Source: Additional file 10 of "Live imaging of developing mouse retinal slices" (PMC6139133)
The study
The authors cut retinas from young mice into 200 µm cross-sections, embed them in agarose, keep them alive in culture medium and film them on an inverted confocal microscope, to test whether such slices are suitable for following cell events during retinal development.

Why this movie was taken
It is part of the test on retinal neurons, using horizontal cells at postnatal day 2 (P2). The mice carry Cx57-iCre and Rosa26R-mTmG, so horizontal cells make a membrane-bound eGFP (green) that outlines the cell body and its processes (neurites). The rest of the retina carries a membrane-bound red protein, tdTomato, which is not visible in the frames supplied. No drug or mutation is being tested. Single panel on a black border, showing two neighbouring green cells in cross-section. Z-stacks of 19 images (19.90 µm thick) were taken every 10 min for 460 min; playback 10 frames per second. Scale bar 20 µm. The clock is in minutes; both the first and last frames supplied read 0 min, so times should be read from the clock.

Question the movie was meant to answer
What do the cell bodies and neurites of neighbouring horizontal cells do over time, and how do the neurites of one cell relate to those of the other?

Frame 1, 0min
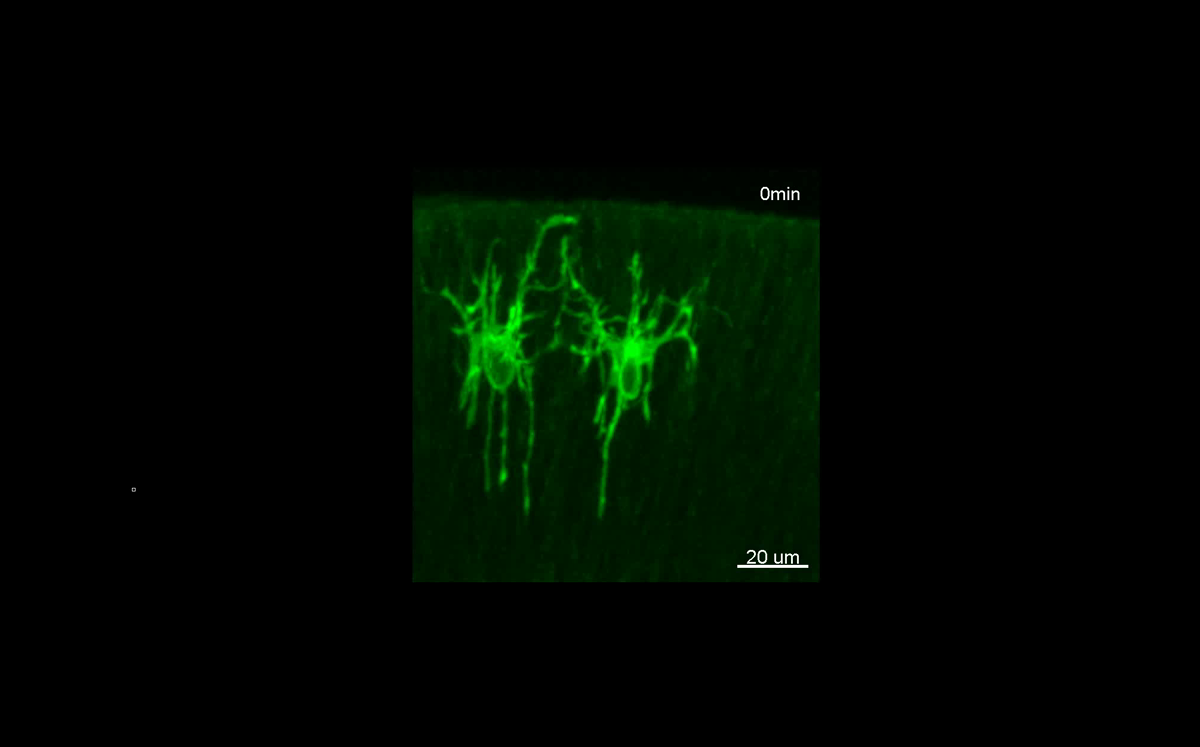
Horizontal cells are retinal interneurons that, when mature, spread flat arbors in the outer plexiform layer, contact photoreceptor terminals and feed signals back to them. At P2 these cells are still building that arbor. Other work describes young horizontal cells as radial neurons with long apical and basal neurites that become lateral between about P3 and P5 (PMC7237215; PMC2919532), and interactions between the vertical neurites of neighbours are thought to help set spacing and territory. Cx57-iCre switches on membrane eGFP in these cells, so the movie can test whether the neurites are stable or exploratory, and whether they avoid, touch or overlap those of a neighbour.

Both cells are in this immature, multipolar state. Membrane eGFP rings each unlabelled interior, and the cell bodies sit about 37 µm apart, roughly level within the tissue. Each sends neurites toward the nearby apical surface of the retina, and thinner, straighter ones 30–35 µm the opposite way, alongside short oblique and lateral branches. The left cell's longest process nearly reaches the edge, then bends toward its neighbour. Between the cells, fine branches already meet or cross in the image, but because a projection through about 20 µm flattens depth, true membrane contact remains unproven.

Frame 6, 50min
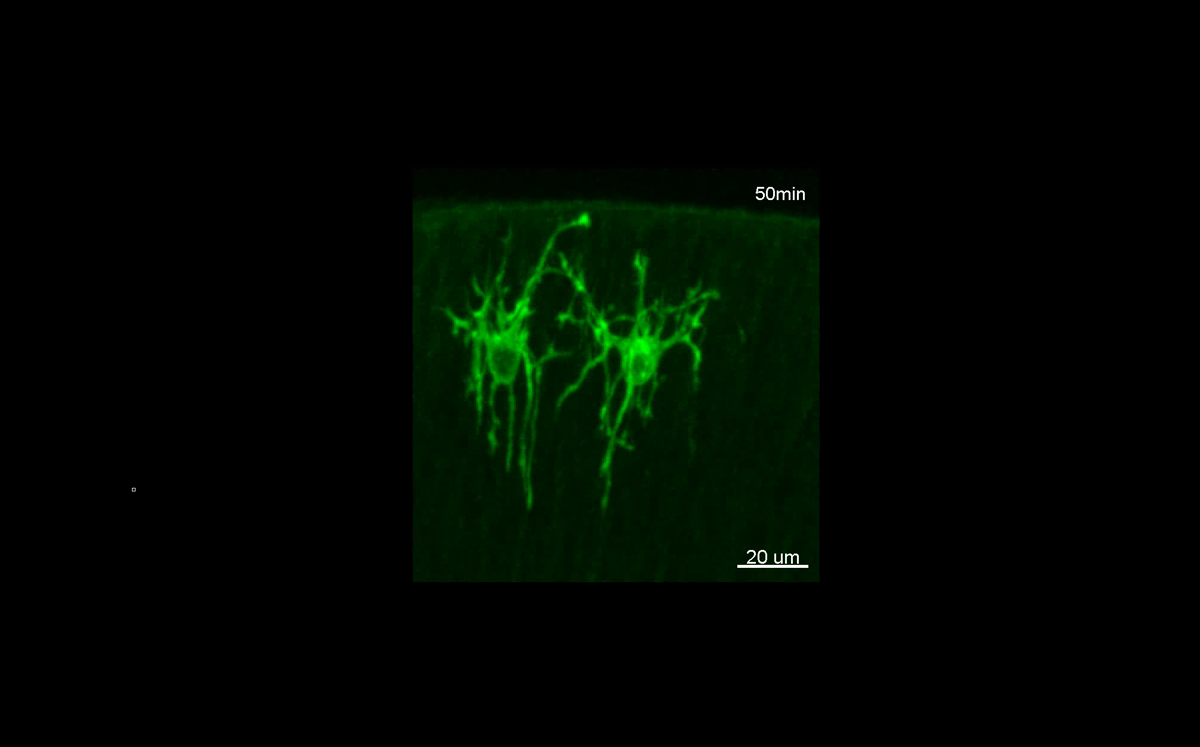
Both cells are exploring with their neurites while their cell bodies stay nearly in place, so the immature arbor is being tested and revised rather than simply enlarged. By 20 min the right cell has extended an oblique neurite toward its neighbour and away from the tissue edge, and it persists at 50 min. The left cell's lateral branch reaches almost to the right cell's arbor at 20 min and still holds that reach at 50 min, now with a side twig. The right cell's descending branch that seemed to meet it at the start instead withdraws to a forked stub, so that apparent contact was transient and ended by a change on one side only.

Nearer the apical side, the bridge between the two arbors persists, and its sagging strand now arches. This could reflect adhesion, tension or overlap in projection. The left cell's longest apical process holds its reach while its tip gathers into a growth-cone-like swelling. Shorter basal neurites of the left cell lose length, but the longest on each cell barely changes. Local actin and microtubule remodelling probably drives this selective turnover; retraction after contact fits repulsion, but random exploration could look the same.

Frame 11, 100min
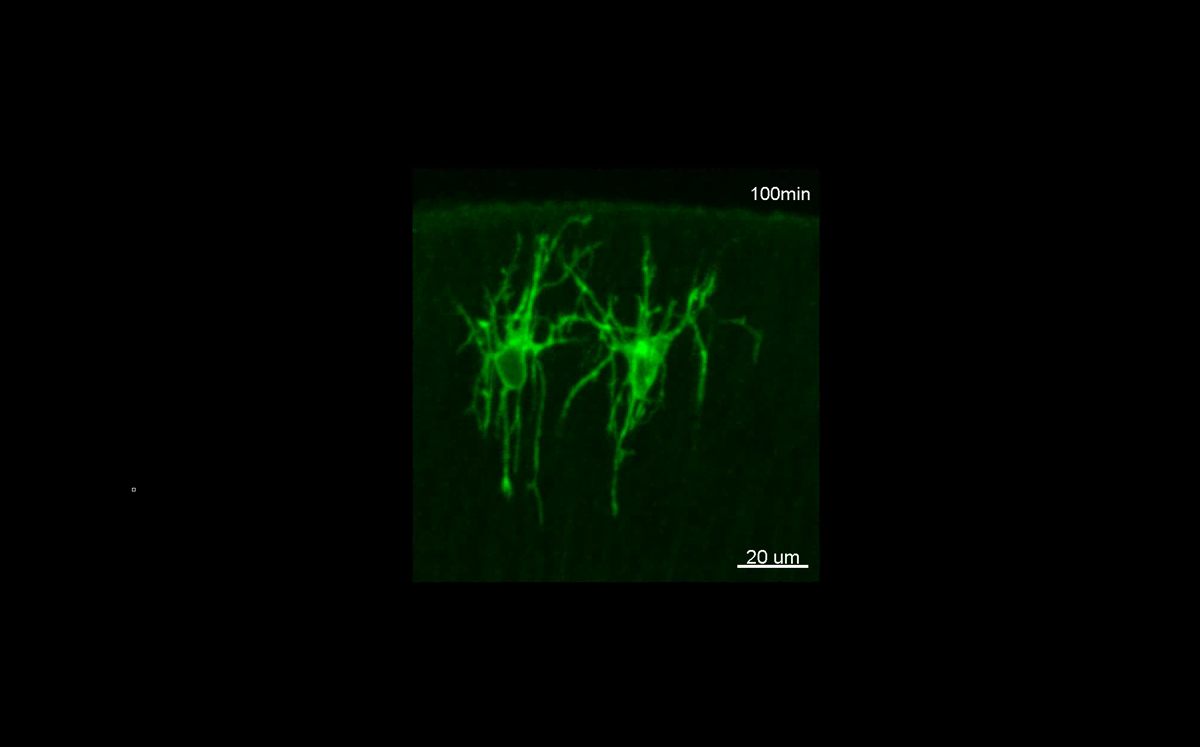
The two horizontal cells keep rebuilding their arbors in both vertical directions while their cell bodies move little, so early vertical growth has not yet given way to a purely lateral arbor. The right cell's longest basal neurite lengthens by roughly 7–8 µm by 60 min, then loses much of that gain by 80–90 min. Its apical neurite and several basal neurites of the left cell end longer, and the left cell loses its swollen apical tip between 60 and 80 min, leaving a thin one beside newly visible apical processes.

Between the cells, a lateral branch of the right cell, bearing short side twigs at 80 min, reaches the left cell's proximal arbor and stays through 100 min. The earlier apical "bridge" now looks more like crossing neurites, which favours overlap over a fixed adhesion. So the cells tolerate overlap at least briefly, without evident mutual retraction. The many changes that appear together at 80 min built up over some 20 min, because the 70 min view repeats the 60 min image, so they need not be one abrupt event.

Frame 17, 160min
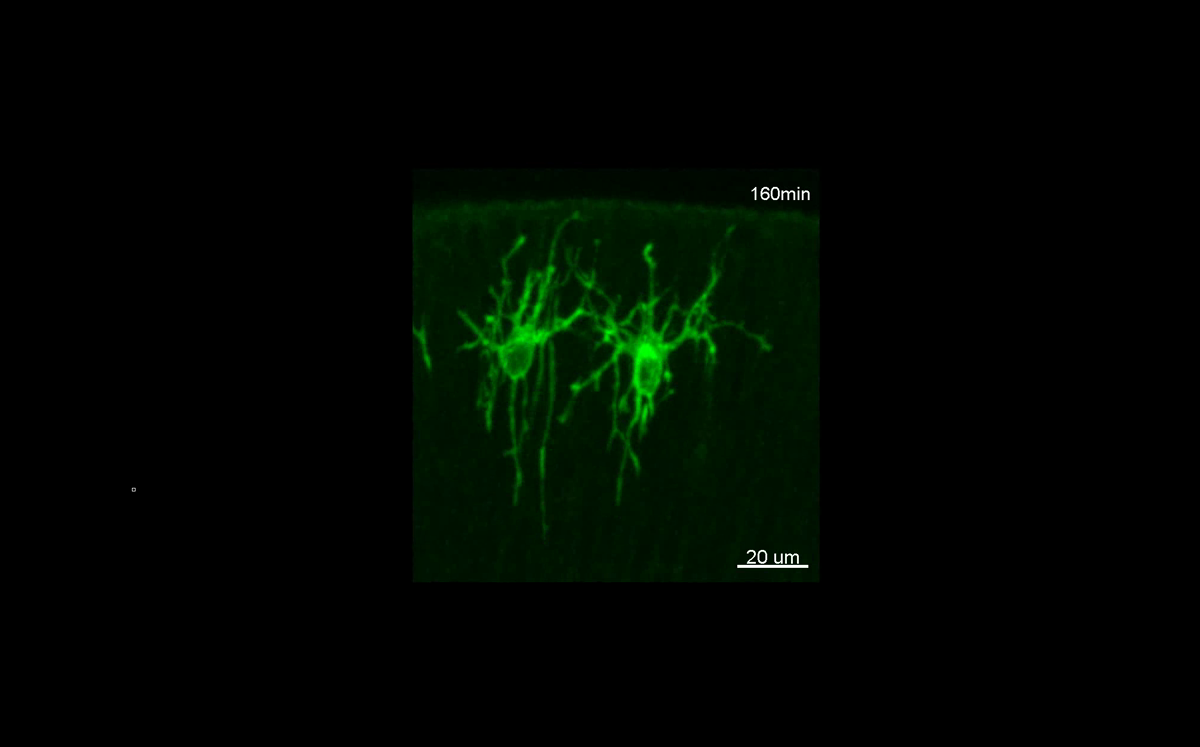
Each branch is gaining or losing length largely on its own, even where branches share a parent neurite. On the right cell's outer arm, away from its neighbour, the descending branch thins from 120 min and ends as a stub, roughly 12 µm shorter. From the same region, an apical branch lengthens by about as much and a lateral branch becomes continuous with the arm. Local cytoskeletal control probably allows these opposite fates. A basal side twig also grows into a true fork, and the oblique neurite facing the left cell sprouts swollen tips. The left cell loses reach in its thick apical processes, while its thinnest one still nears the edge.

Between the cells, the bridge straightens into a stout arm rooted on the left cell, meeting fine right-cell twigs; my earlier assignment of that bridge solely to the right cell now looks doubtful. Its persistence suggests tolerated contact or overlap, not prompt repulsion. Near-identical views at 130 and 140 min make any pause there unreliable.

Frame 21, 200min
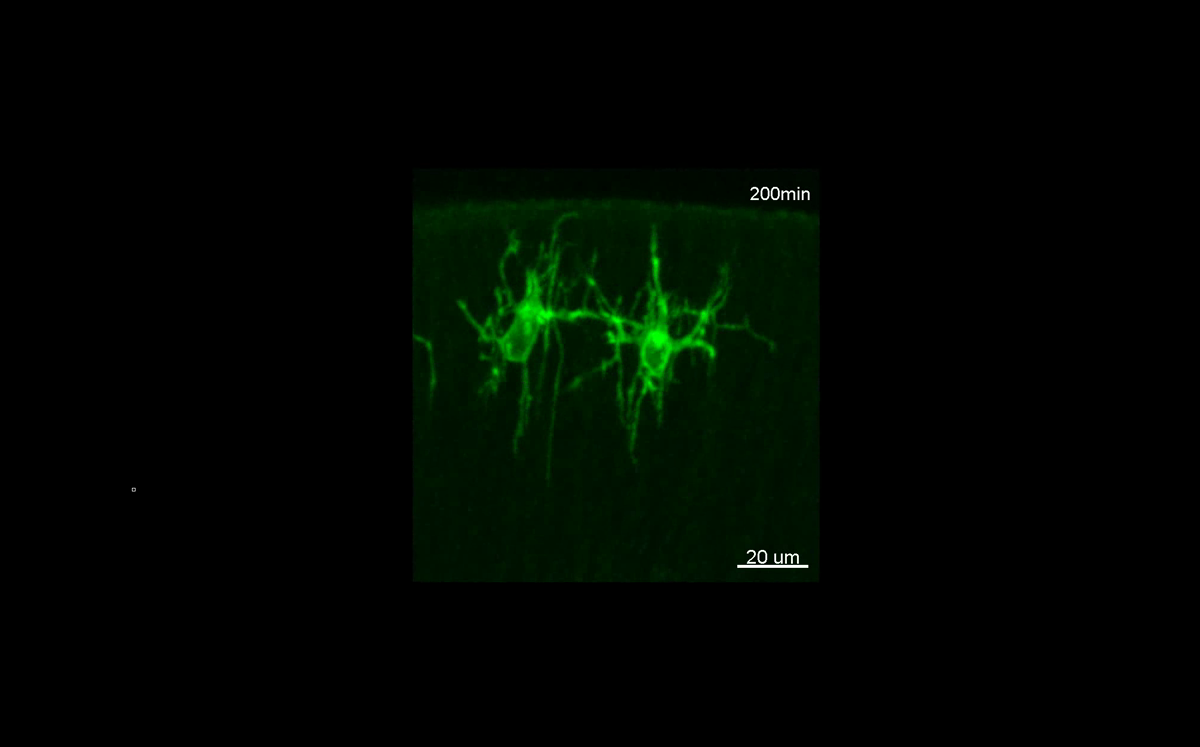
Both horizontal cells now pull back from the basal side, a coordinated change on top of the branch-by-branch turnover described earlier. The left cell's main basal neurite loses about 18 µm between 170 and 200 min and its second long one about 10 µm, while the right cell's basal fork shortens and simplifies; the 180 min view repeats 170 min, so no pause can be read before this. In the wider recording of the same slice, a third horizontal cell keeps its basal process over these minutes, which argues against a slice-wide collapse. The right cell's outer apical process also shortens while its central one straightens and ends longer, so retraction is not universal.

Both cell bodies sit about 5 µm closer to the apical edge, much of it in the last step, while several lateral tips stay in place. The left cell body elongates toward the root of its stout arm, which now runs almost level into the right cell's arbor, so part of its shift is a change of shape. Actomyosin may be drawing each cell body toward its lateral arbor, an early step in layer alignment. The neurites still overlap without obvious repulsion; adhesion remains unproven.

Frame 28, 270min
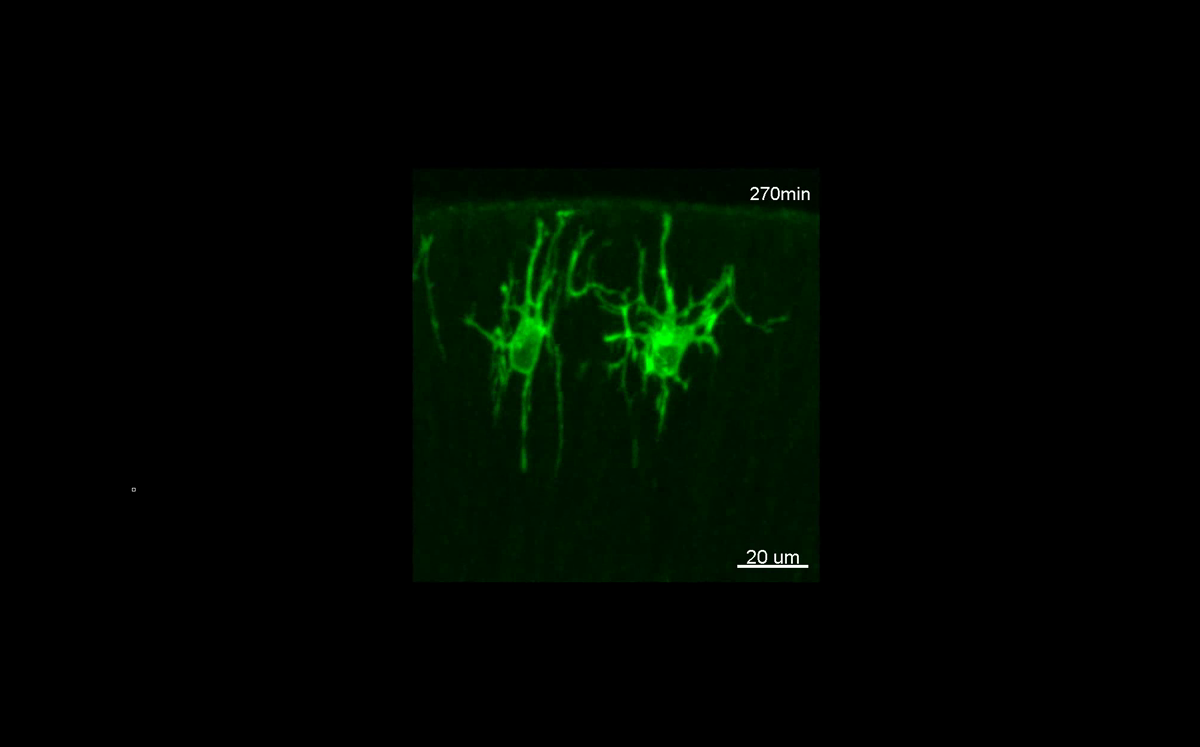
The link between the two horizontal cells comes apart, so their contact or overlap was long-lived but not permanent. The stout arm thins from 210 min, is thread-like at 220 min and still reaches the left cell's stump at 240 min. By 250 min a gap of several micrometres separates that stump from a process still attached to the right cell. This process ends in a hook turned apically a few micrometres from the left cell's apical neurites. Assigning the whole arm to the left cell was probably wrong, since the right cell appears to own at least part of it. Withdrawal followed by turning could be contact repulsion, but the hook stays beside its neighbour's arbor, which fits repulsion poorly; lost adhesion or random retraction could look similar.

The left cell body drops back by about 3–4 µm between 210 and 250 min, undoing most of its recent apical shift, while the right cell body keeps its new level. The right cell's oblique neurite facing its neighbour fades, and its basal fork simplifies. Meanwhile both cells strengthen apical neurites: the left forms thick parallel ones, and the right adds a second. The left cell's main basal neurite regrows slightly, so the earlier shared basal withdrawal was not sustained. Resources may be shifting from lateral contact to vertical exploration.

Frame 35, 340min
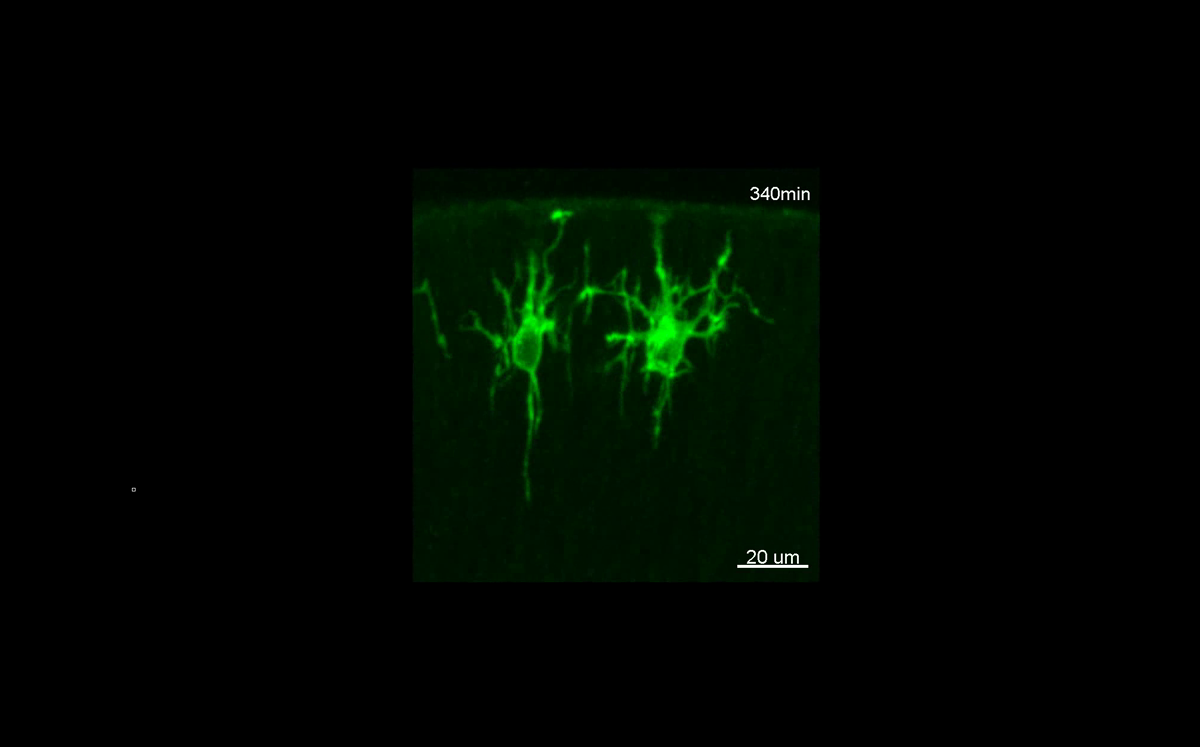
The right cell's neurite facing its neighbour reorganises rather than retreating for good, so the two cells approach again after their separation. Its apically turned hook shrinks from 290 min, is still present at 300 min and is reduced to small twigs by 310 min. By 320 min the same process is a straighter lateral arm with a swollen branch point, fine twigs above and below, and a faint strand toward the left cell's arbor. At 340 min a thin left-cell twig curls close to this node, though contact is unproven. This renewed approach weakens a lasting-repulsion reading, and my suggested shift from lateral contact to vertical exploration now looks wrong.

Vertical exploration becomes more selective. The left cell's thick apical processes lose about 9 µm of reach, while its thin one holds the retinal edge with a swollen tip, perhaps anchored there. The right cell's main apical neurite likewise ends in a broadened foot. The left cell's main basal neurite gains about 8 µm, mostly by 300 min, as its parallel neurite fades. Local cytoskeletal stabilisation probably spares some branches. Both cell bodies hold position.

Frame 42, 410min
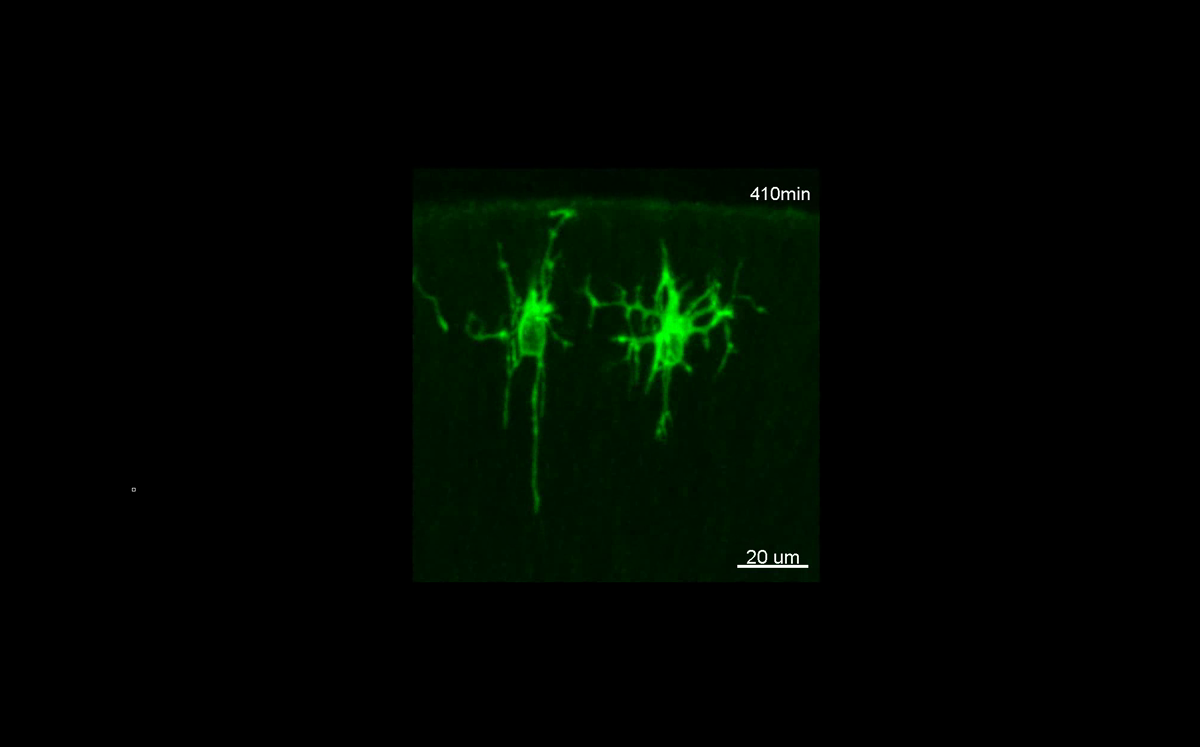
The two horizontal cells separate again after their renewed approach, this time mainly because the left cell gives up its side. Its curled twig thins by 380 min and is gone by 390 min, leaving shorter, lower twigs, while the right cell's lateral arm persists with a clearer forked tip. Such one-sided loss gives little support to mutual repulsion, although contact-triggered withdrawal of the left twig remains possible.

Apical neurites also diverge. The left cell's thick processes collapse to a short cone, but an outer thin one gains about 9 µm and the edge-reaching one survives, its tip spreading along the retinal edge and its shaft becoming beaded. The right cell's main apical neurite instead thins and withdraws about 7 µm, so its broadened foot was no lasting anchor. Adhesion at the left tip is probably stronger.

The left cell body rises again by about 4 µm, in steps between 380 and 410 min, while its basal tips hold or extend. A body-only shift suggests internal pulling rather than whole-cell drift, though sampled depth may contribute.

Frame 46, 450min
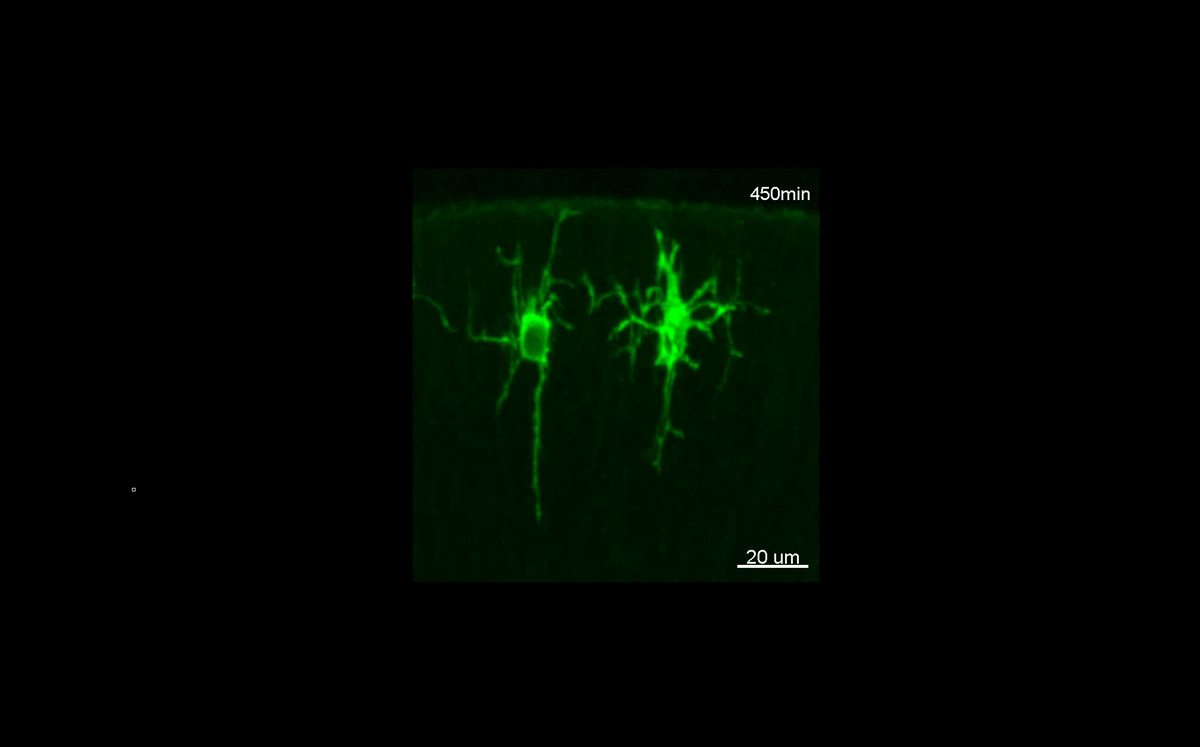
The two horizontal cells are still testing the space between them late in the recording. By 450 min the left cell extends a fine twig from the lower shaft of its edge-reaching apical neurite. It ends a few micrometres from the right cell's persistent forked arm, so the earlier separation did not leave lasting avoidance, though contact is not shown.

Vertical growth also continues: the right cell's main basal neurite gains about 7–8 µm by 420 min, then holds its reach while its tip swells and gains a side twig, and its apical process becomes two-pronged. The left cell's remaining thick apical cone disappears, leaving a compact cell body, and a minor basal neurite shortens. Its edge-reaching tip spreads both ways, then keeps only one arm. That neurite's shaft is now smooth, so its earlier beading was probably not degeneration. Local cytoskeletal remodelling probably explains these opposite fates, although sampled depth may exaggerate the 420 min step.

